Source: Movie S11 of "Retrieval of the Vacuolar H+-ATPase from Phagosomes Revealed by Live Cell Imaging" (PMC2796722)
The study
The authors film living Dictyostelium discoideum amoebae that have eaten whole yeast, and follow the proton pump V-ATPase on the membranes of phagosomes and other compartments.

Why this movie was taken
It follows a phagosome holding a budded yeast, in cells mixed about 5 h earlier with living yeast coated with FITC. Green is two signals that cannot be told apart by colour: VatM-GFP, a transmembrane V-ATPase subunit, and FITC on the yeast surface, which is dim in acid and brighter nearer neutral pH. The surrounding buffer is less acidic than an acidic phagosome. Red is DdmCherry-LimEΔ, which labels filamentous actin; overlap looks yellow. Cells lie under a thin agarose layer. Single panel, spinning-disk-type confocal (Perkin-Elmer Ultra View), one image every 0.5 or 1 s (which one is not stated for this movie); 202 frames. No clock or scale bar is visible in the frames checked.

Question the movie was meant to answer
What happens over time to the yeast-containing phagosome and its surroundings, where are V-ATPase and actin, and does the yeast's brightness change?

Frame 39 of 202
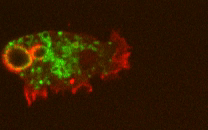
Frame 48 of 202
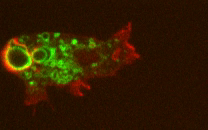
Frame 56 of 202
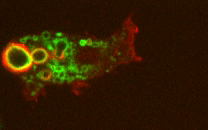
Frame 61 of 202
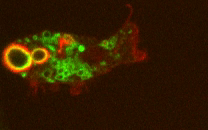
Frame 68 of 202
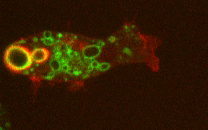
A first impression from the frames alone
Bulk separation of pump-bearing membrane as a whole vacuole, driven by actin, after the phagosome has opened. Seen: after the rim brightens at 42-43, a VatM-rich arc stands off the yeast wall as a second concentric outline around the bud (clear at 46-48). It narrows by 52. A VatM vacuole is open just beyond it at 56 with actin capping its bud-facing end, and a dense actin block or column then advances along it at 58-64, away from the phagosome. Known: the usual route retrieves V-ATPase by WASH-actin before exocytosis. Inference: here an acidic phagosome opened first and its pump membrane was recovered afterwards, in one large piece, which would keep the pump from being left on the cell surface. Neck and scission are not resolved, so a neighbouring contractile vacuole filling at that moment is still possible.

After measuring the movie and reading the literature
Amoeba salvages pump membrane while expelling a yeast
As the compartment holding a swallowed yeast opens to the outside, the amoeba splits off a large sac of its proton-pump membrane and moves it inward ahead of a block of actin, as the authors of the movie already reported.

First, what could not be tested: neck and scission are not resolved in this plane, and no entry dye, dajumin or WASH mutant is available for this cell. The rest is one event in one cell, backed by the paper's other movies.

The event is real, and it is the authors' own headline result, shown from this same movie. Mother-rim green steps from 105.6 to 168.1 between frames 42 and 43 and then holds. FITC is dim in acid, so the likeliest meaning is connection to the buffer. A brighter VatM arc then stands off the bud and moves from 10.75 px to 15 px from its centre over frames 45-52, while the yeast wall stays at 6-7 px.

Could the vacuole be a neighbouring bladder instead? Green-dark pockets do lie near its later position at 42-44 and 49-52, which speaks for that. The red channel separates the two, because a fluid lumen excludes cytosolic red. The crescent does so (42-45 against about 60) through frame 51 and has lost it by 52; the round lumen excludes red at 53-54 (44-45). The pockets scarcely do, though frame 52 is ambiguous. So the lumen passes from crescent to vacuole. Actin fills the space between them from 51-55, caps the vacuole at 56 and follows it. After frame 60 the vacuole is followed only by eye.

A large vacuole separates in 4 of 4 other premature-exocytosis movies opened. Brightening comes first in 3 of 3 FITC-yeast cases, this one included. S10 shows the bulge continuous with the phagosome. Both are absent in the 1 normal case, S7.

The source paper says all of this. Figure 6B labels vacuole and actin in this movie; Figure 7 draws the sequence; Figures 5B, 9 and 11 show further cases. The Discussion places buffer influx at first connection, then separation of a V-ATPase-rich vacuole on an actin tail. The authors count expansion followed by separation in 11 of 14 events, and a dajumin test excludes the contractile vacuole in another cell.

Cause remains inferred: timing does not prove that influx makes the bulge or that actin cuts it off. Keeping the pump off the surface is only partly right, since remaining pump reaches the plasma membrane and is retrieved from there. The comparison with WASH-driven small-vesicle retrieval rests on other work. What is left as new is frame-level timing in one cell, which the paper's model already implies.

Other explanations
1. A separate contractile-vacuole bladder filling at that moment, about 3%. For: VatM labels that system; green-dark pockets near the site at 42-44 and 49-52. Against: those pockets hardly exclude red, whereas the true lumen does; continuity in S10; vacuole without dajumin in Fig S4 (one other cell).
2. Separation before opening, about 1%. For: the shallow double peak at 38; the abstract's 'before exocytosis'. Against: brightening is complete at 43, and the crescent with red exclusion opens at 46 and later; the same order in S10 and S13. The paper's word exocytosis means release of the particle.
3. Focus, drift or display change, under 1%: mother ring fixed, background constant.
4. Brightening mainly from added VatM rather than FITC: unlikely, as both mother and bud rims step within one frame and the released yeast stays green at 202; the colours cannot be separated.

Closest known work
PMC2796722 (opened): nearest; same movie, event, order and interpretation. Left as new: only my frame-level numbers and the red-exclusion hand-over check, which add no biology.
PMC5450189 (opened, passages): describes WASH-made actin clustering V-ATPase into small recycling vesicles before exocytosis of neutral postlysosomes; same cargo and actin link, different carrier and timing.
PMC5900056 (opened, passages): V-ATPase removed before exocytosis of Cryptococcus from Dictyostelium, plus a WASH-independent exit; no large-vacuole separation in the passages read.

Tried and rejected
A check's automatic bud tracking drifted off into the cytoplasm; its two bud kymographs were discarded and a constrained tracker used. Dark-lumen tracking on green cannot tell a lumen from a gap between vesicles and picked up pockets at 42-44 and 49-52; red exclusion was therefore added. Box-averaged green in S10 shows only a small step (green mean 37.6 to 42.1 at frames 160-161) because other green membranes lie in the box; it is clear by eye. My earlier statements of a single peak through frame 43 and of an 8-10 frame lag before actin are corrected here: a shallow second peak exists at 38, and actin is detectable beside the crescent by 51-52.

